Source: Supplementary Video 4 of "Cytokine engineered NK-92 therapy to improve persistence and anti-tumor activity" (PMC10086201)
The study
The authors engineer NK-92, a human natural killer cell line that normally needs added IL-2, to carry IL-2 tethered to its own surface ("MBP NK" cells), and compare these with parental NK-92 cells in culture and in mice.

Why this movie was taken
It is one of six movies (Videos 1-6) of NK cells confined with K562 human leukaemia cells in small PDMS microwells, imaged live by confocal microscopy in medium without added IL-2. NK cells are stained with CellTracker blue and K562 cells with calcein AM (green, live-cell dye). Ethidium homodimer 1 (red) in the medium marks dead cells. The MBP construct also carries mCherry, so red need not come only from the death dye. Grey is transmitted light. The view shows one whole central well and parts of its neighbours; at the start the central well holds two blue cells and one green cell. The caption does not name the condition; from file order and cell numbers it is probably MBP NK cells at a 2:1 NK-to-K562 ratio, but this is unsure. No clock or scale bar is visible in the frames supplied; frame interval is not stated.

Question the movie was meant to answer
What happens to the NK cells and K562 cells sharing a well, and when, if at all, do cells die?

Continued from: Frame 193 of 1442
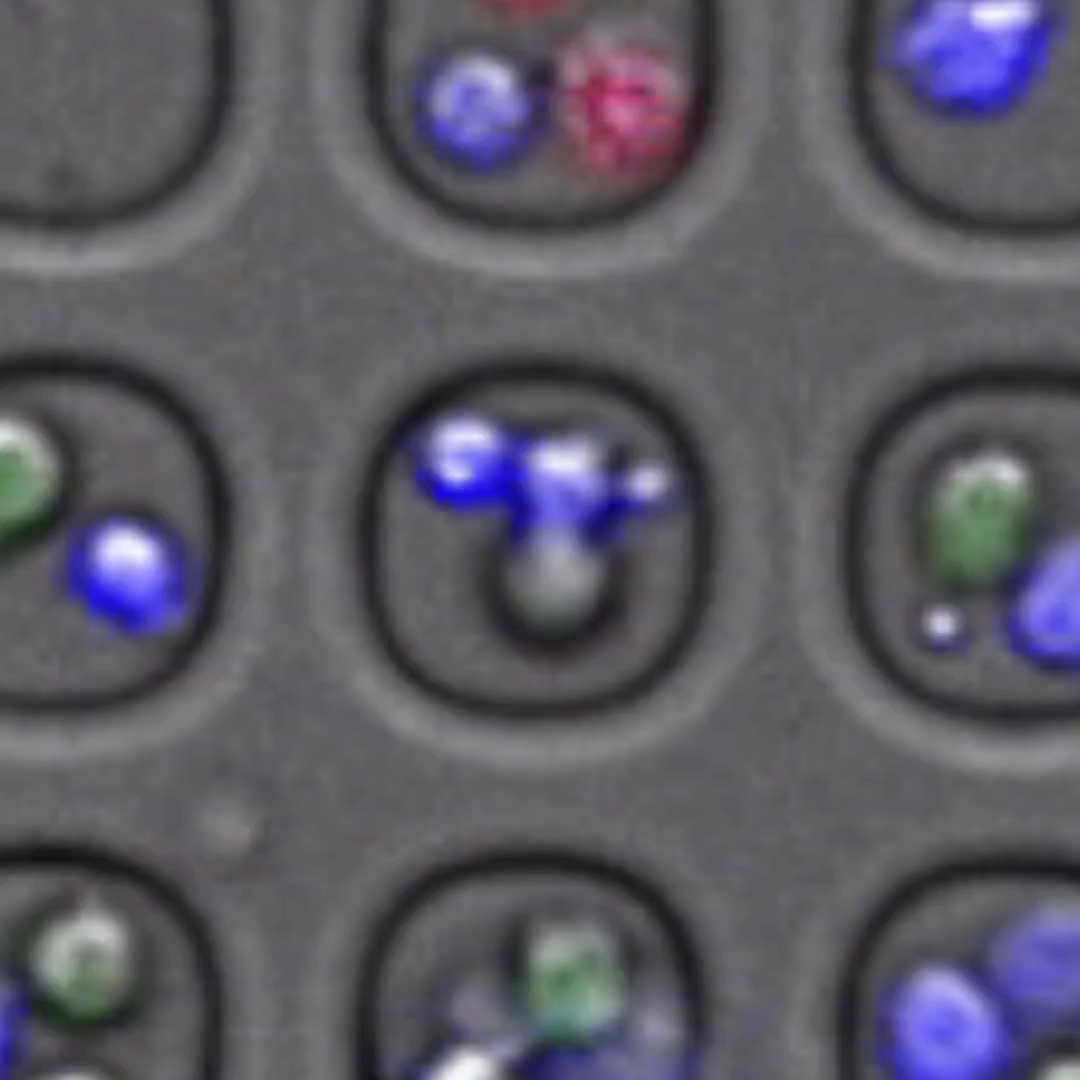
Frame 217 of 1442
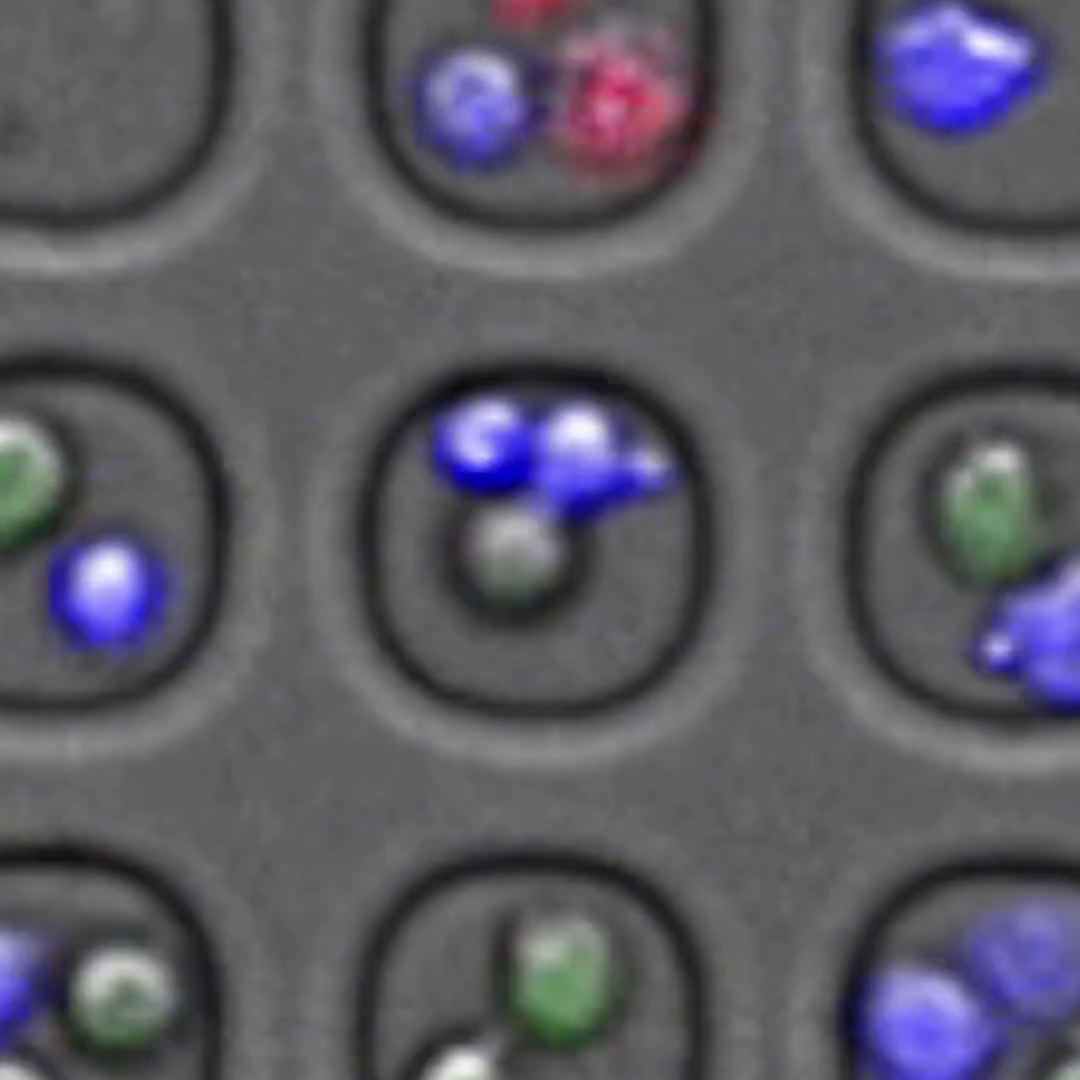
The larger NK cell is disengaging from the K562 cell. Its broad hold has narrowed to a small point of contact at the target's edge, and its body has compacted beside the smaller NK cell, drawing the knobbed tail in. Actomyosin contraction and loss of adhesion probably drive this. Killers often let go as a target dies, but they also leave targets they have not killed, so release alone does not show death.

The K562 cell stays round, unblebbed and ethidium-negative. A faint trace of calcein is visible along one side, which fits either a partly emptied cell or a full one lying mostly outside the confocal plane; its blurred face and dark rim favour the second. The target has shifted again and now lies close to both NK cells, perhaps towed by the remaining contact.

In the well below, the blurred NK cell seen around the target is gone and the target is still clearly calcein-positive, so it was probably passing overhead rather than attacking. In the well beside the central one, an NK cell has spread a lobe up to or against its calcein-positive target.

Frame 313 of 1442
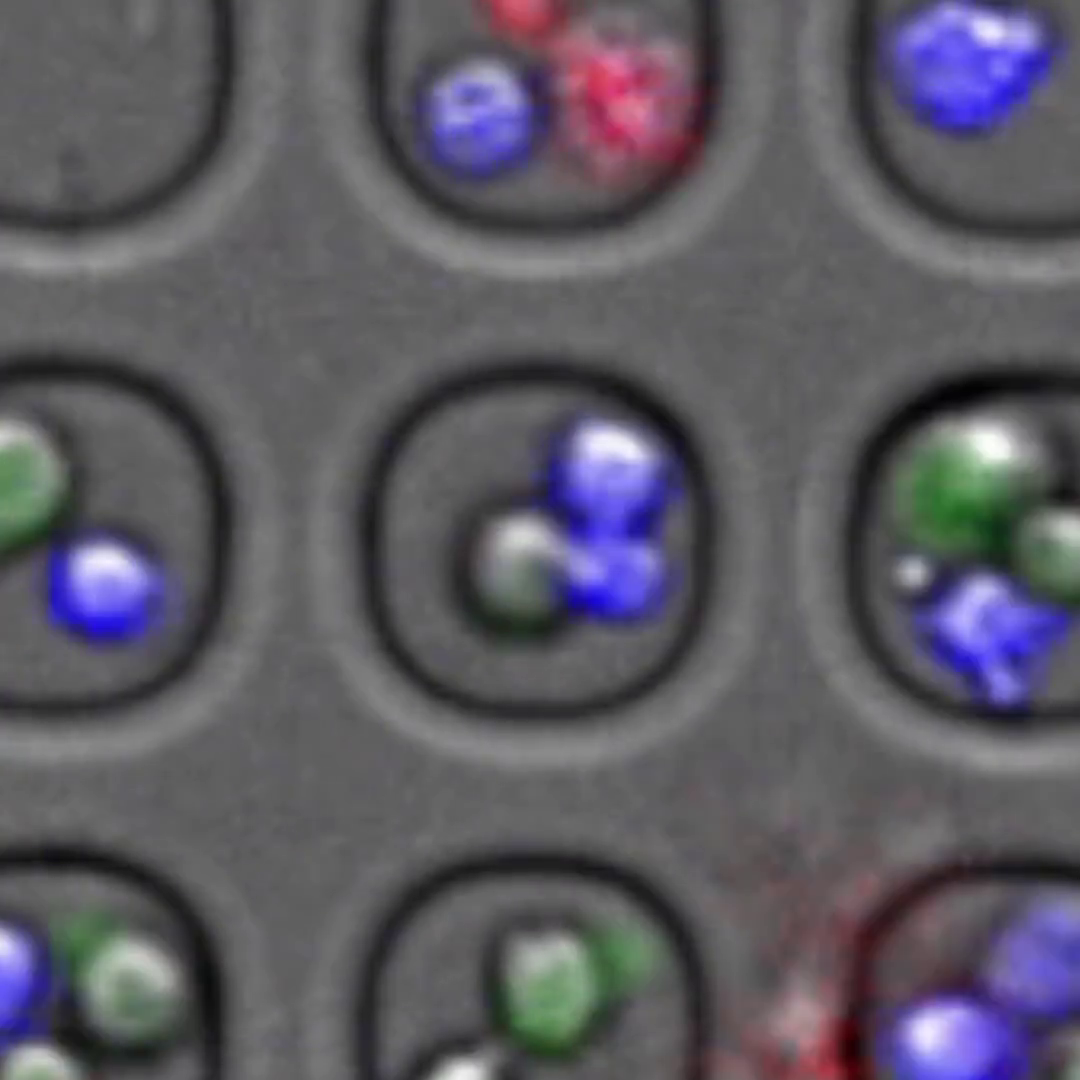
The smaller NK cell, passive until now, has become motile and engaged the K562 cell as the larger one let go. It slid onto the target's edge and lost its roundness, lay over it, then crossed quickly to the opposite side and has pressed there since, still joined to the larger NK cell. That cell has drawn in its tail and rounded up near the wall. The two could have exchanged places during the fast crossing, but the cell now on the target is still the smaller and the more strongly CellTracker-labelled, which favours this reading. Engagement of one target by several killers is known from other work.

The K562 cell keeps its calcein trace, round blurred outline and lack of ethidium, so injury is possible and death is not shown. A K562 cell in the well diagonally below also blurred, dimmed and then brightened again, which shows that dim calcein here can be reversible.

In the well below, the target has put out a calcein-filled lobe, probably a bleb with its membrane intact. Beside the central well, an extra calcein-positive cell appeared abruptly, as red-labelled material appeared between wells; both probably drifted in, since division would not be so sudden. The target already there now looks larger and blurred, from swelling or from being displaced.

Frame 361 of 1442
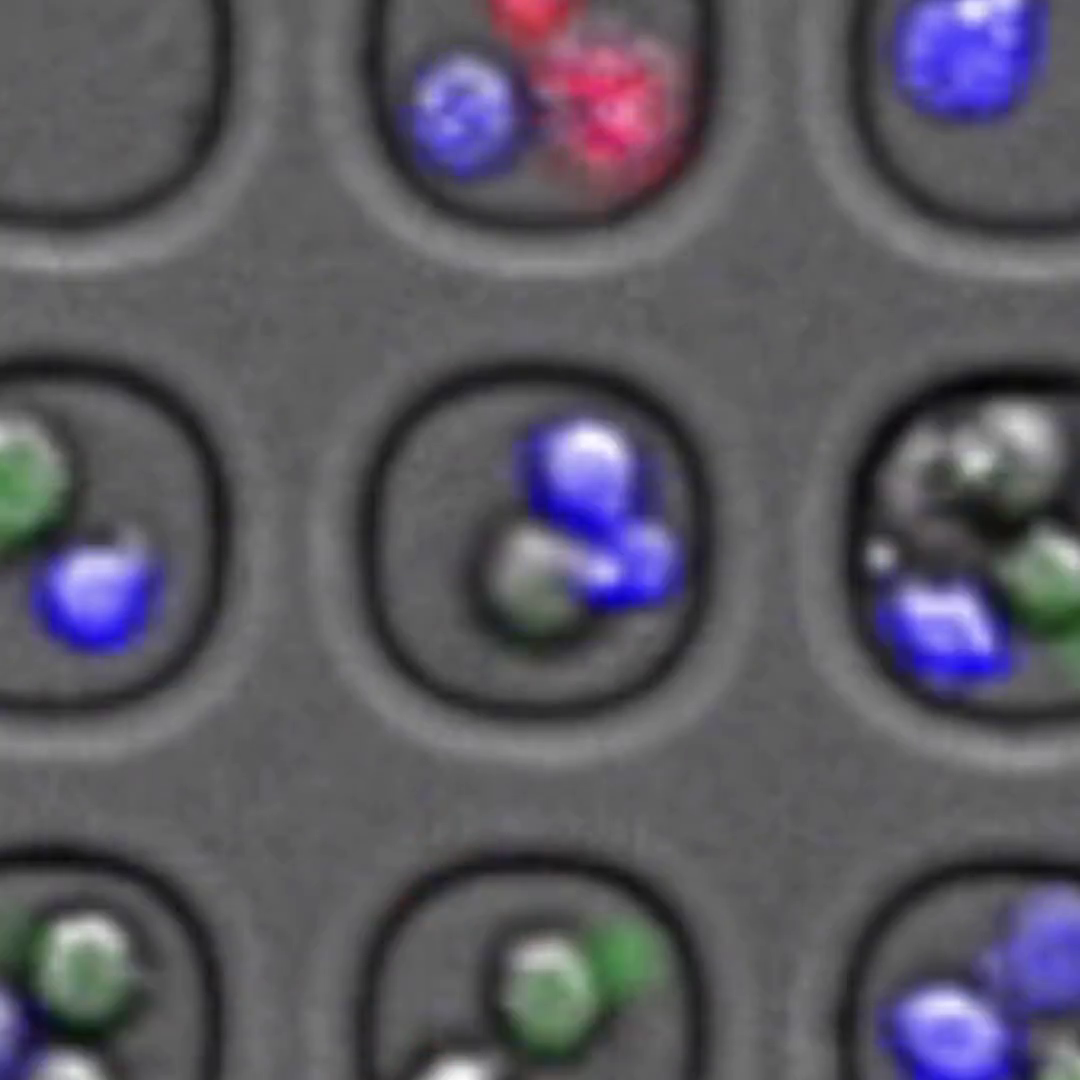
In the well beside the central one, a K562 cell has now died or is dying: it lost nearly all its calcein and went from a large, smooth, blurred body to a lumpy, granular cluster. Its neighbour in the same well stays calcein-positive, so this is not bleaching. In other microwell work, targets that lost calcein abruptly under NK attack swelled and burst (PMC2980494), which would fit. The NK cell touching or close to it drew in its basal projection over the same step, so the order of the two events is not resolved. Part of that well is out of view, so the killer is only probable. A faint reddish tint in the remains is too weak to count as ethidium entry.

The calcein-positive neighbour, the cell that arrived earlier, now has a smooth calcein-filled dome beside it, probably a bleb with its membrane intact.

The central K562 cell stays round and ethidium-negative with a calcein trace. The smaller NK cell still holds its edge while the rounded larger one has moved back near it, so renewed attack is possible.

The loose red-labelled material crossed the well below and left, confirming drift; the target there keeps its calcein and rounded lobe.

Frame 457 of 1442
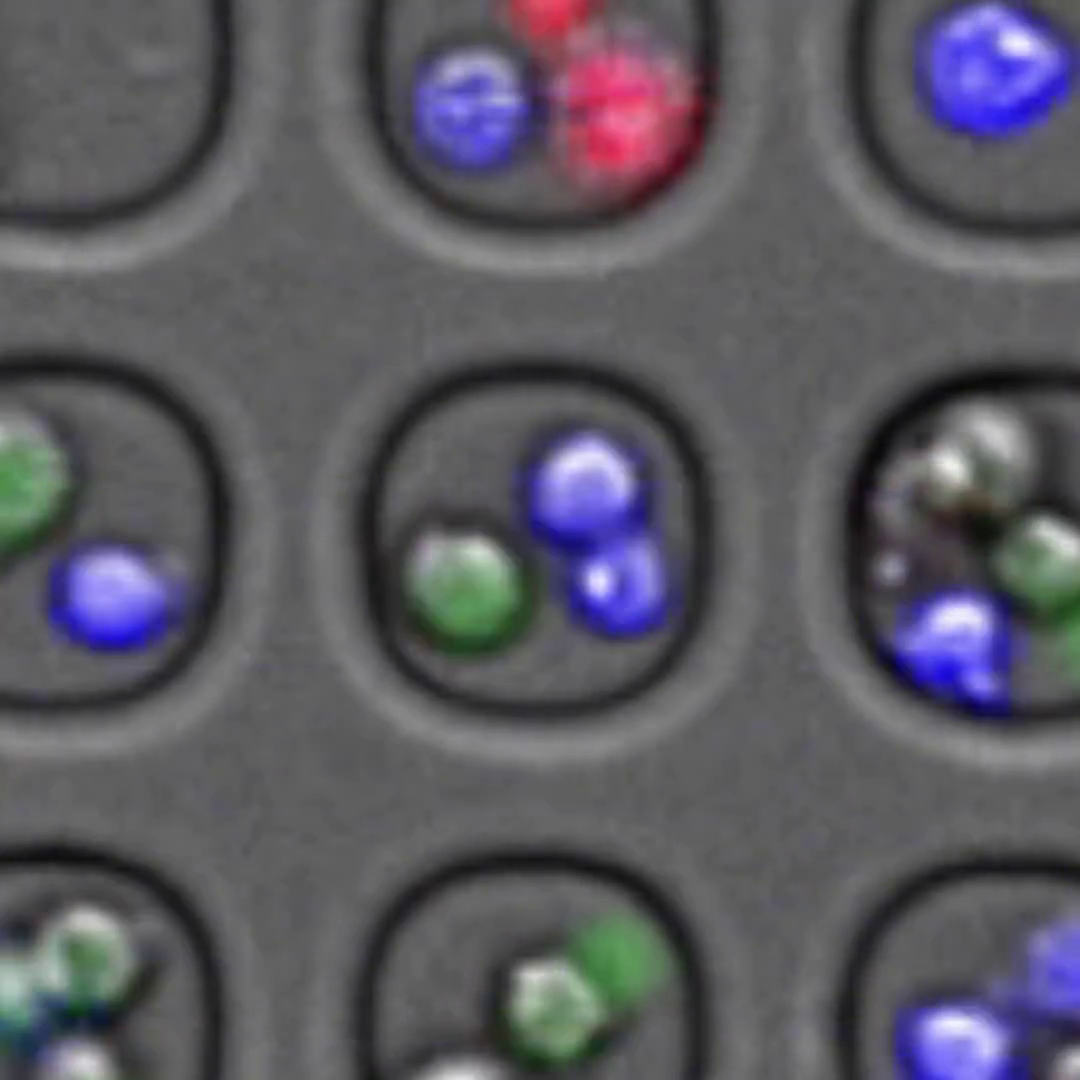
The central K562 cell has been released alive with its calcein back, so neither NK cell's long contact emptied it through perforin pores. The smaller NK cell held a lobe over the target's edge for much of this interval, then drew it back and rounded up. Calcein began to return while the cells still touched, then rose sharply as the target moved clear and its outline turned crisp. Dye lost through pores would not normally refill without fresh calcein AM, so the NK cells more likely lifted the target out of the confocal plane. A general brightening of intact K562 cells in other wells adds a little, but is far too small to explain this recovery. A newly arrived cell is unlikely, given the intermediate step. Both NK cells now sit rounded together, without clear red signal. The contacts have therefore produced no visible kill; a small hit with membrane repair, or slow-acting damage, remains possible.

In the well below, the target's calcein-filled lobe has enlarged while its body looks smaller and rougher, consistent with a growing, organelle-poor bleb and progressing injury. The collapsed cell in the adjacent well stays lumpy, supporting death there independently of dim calcein.

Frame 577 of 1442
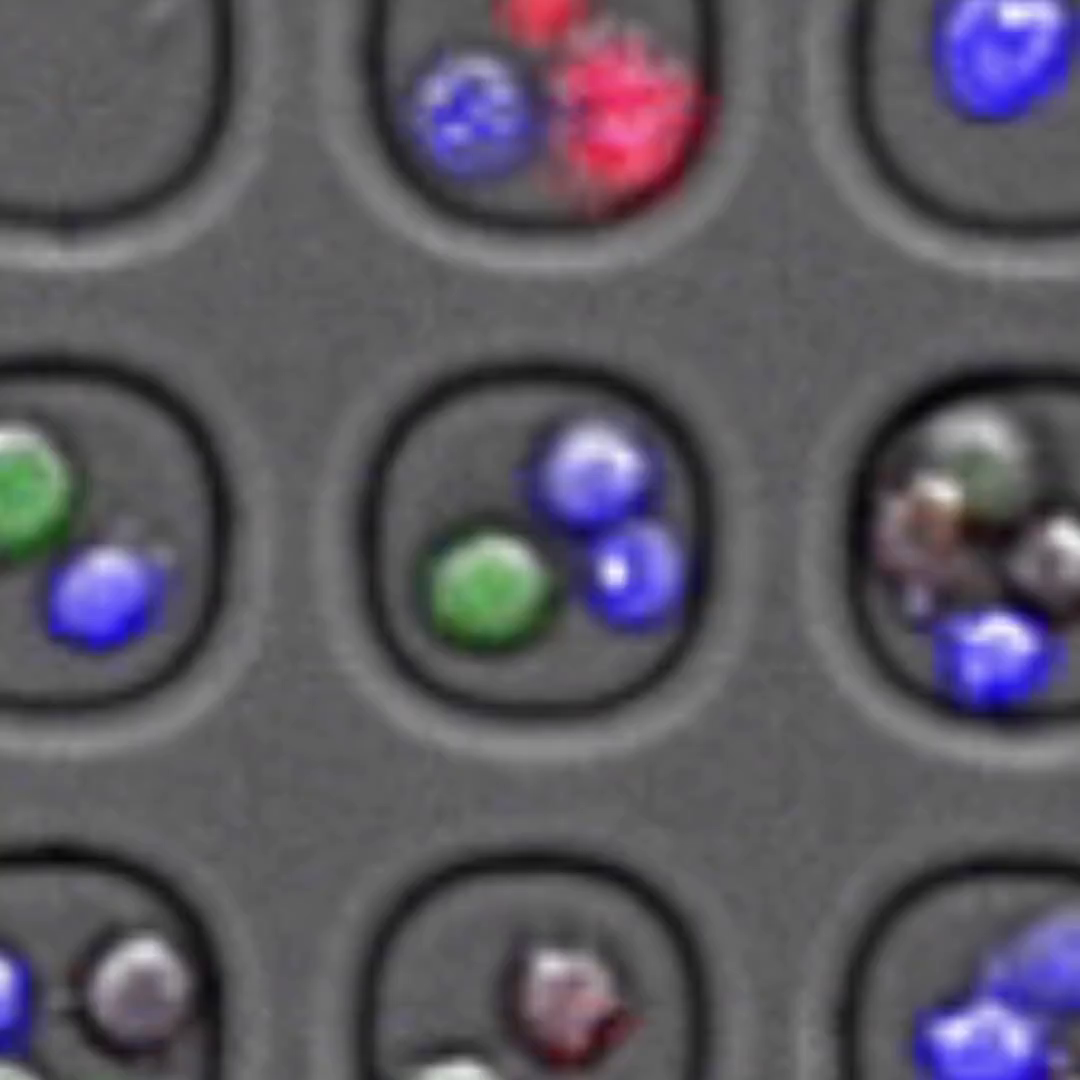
K562 cells in the neighbouring wells are now losing membrane integrity, while the central one survives. In the well below, the target's calcein-filled bleb vanished and its body emptied of dye together, within one image step, leaving a rough remnant. This fits rupture of one shared membrane. Red signal then built up gradually, probably ethidium binding exposed nucleic acid, since K562 cells lack the mCherry construct. No NK cell was visible touching it, so this may be delayed death after an encounter out of view, although spontaneous death is possible.

Beside the central well, the collapsed K562 cell has also gained red tint, strengthening the case for its death. A second target there, which had carried a smooth calcein-filled dome through most of this interval, lost the dome and its body's calcein together at the end. This repeats the bleb-then-rupture route, beside a CellTracker-labelled NK cell that kept reshaping. Serial killing is plausible, but the well is only partly visible. A K562 cell in the well diagonally below also lost its calcein, without clear ethidium.

The central NK cells stay paired; the smaller one briefly extended a protrusion and rounded up again. Their K562 neighbour stays round, calcein-positive and ethidium-negative, so it was not lysed during the earlier contacts.

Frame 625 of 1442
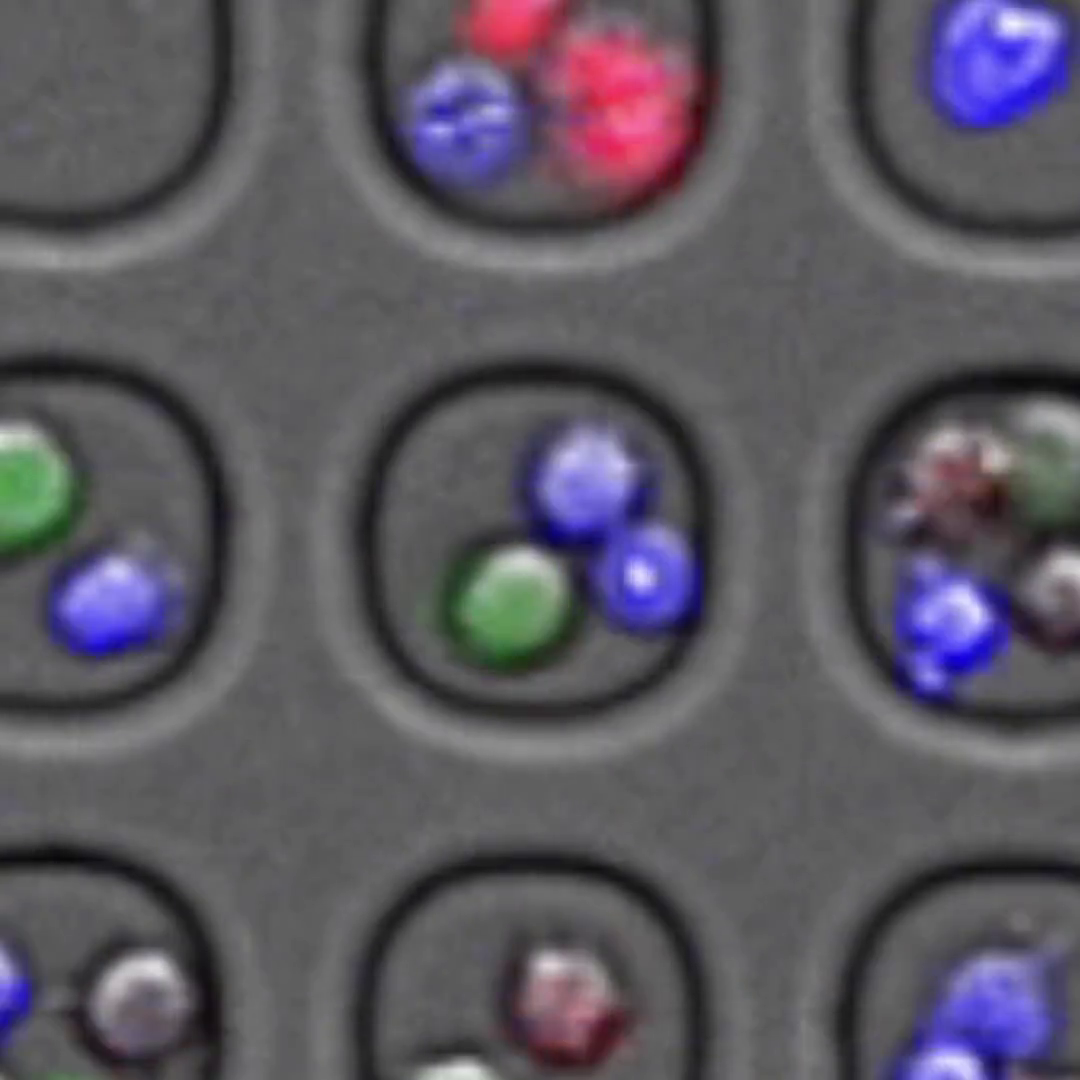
The neighbouring wells are now mostly in the aftermath of death, with no clear new kill. In the well below, the ruptured K562 remnant stays in place while its red signal deepens modestly, consistent with more ethidium reaching and binding exposed nucleic acid.

Beside the central well, the lumpy K562 remnant also turns redder, supporting its death. A rounder K562 cell touching it is dim but holds a steady calcein remnant without ethidium. After the central target's recovery, dim calcein alone should not count as death there. The NK cell below them first pushes a pointed protrusion toward the wall, then replaces it with a small basal knob. This active remodelling, probably actin-driven, shows it has survived the nearby deaths.

In the central well, the larger NK cell widens briefly and rounds up again, still paired with its partner. The K562 cell has moved slightly closer to them but forms no moulded synapse, and remains calcein-positive and ethidium-negative. Proximity alone has still not produced a visible kill.

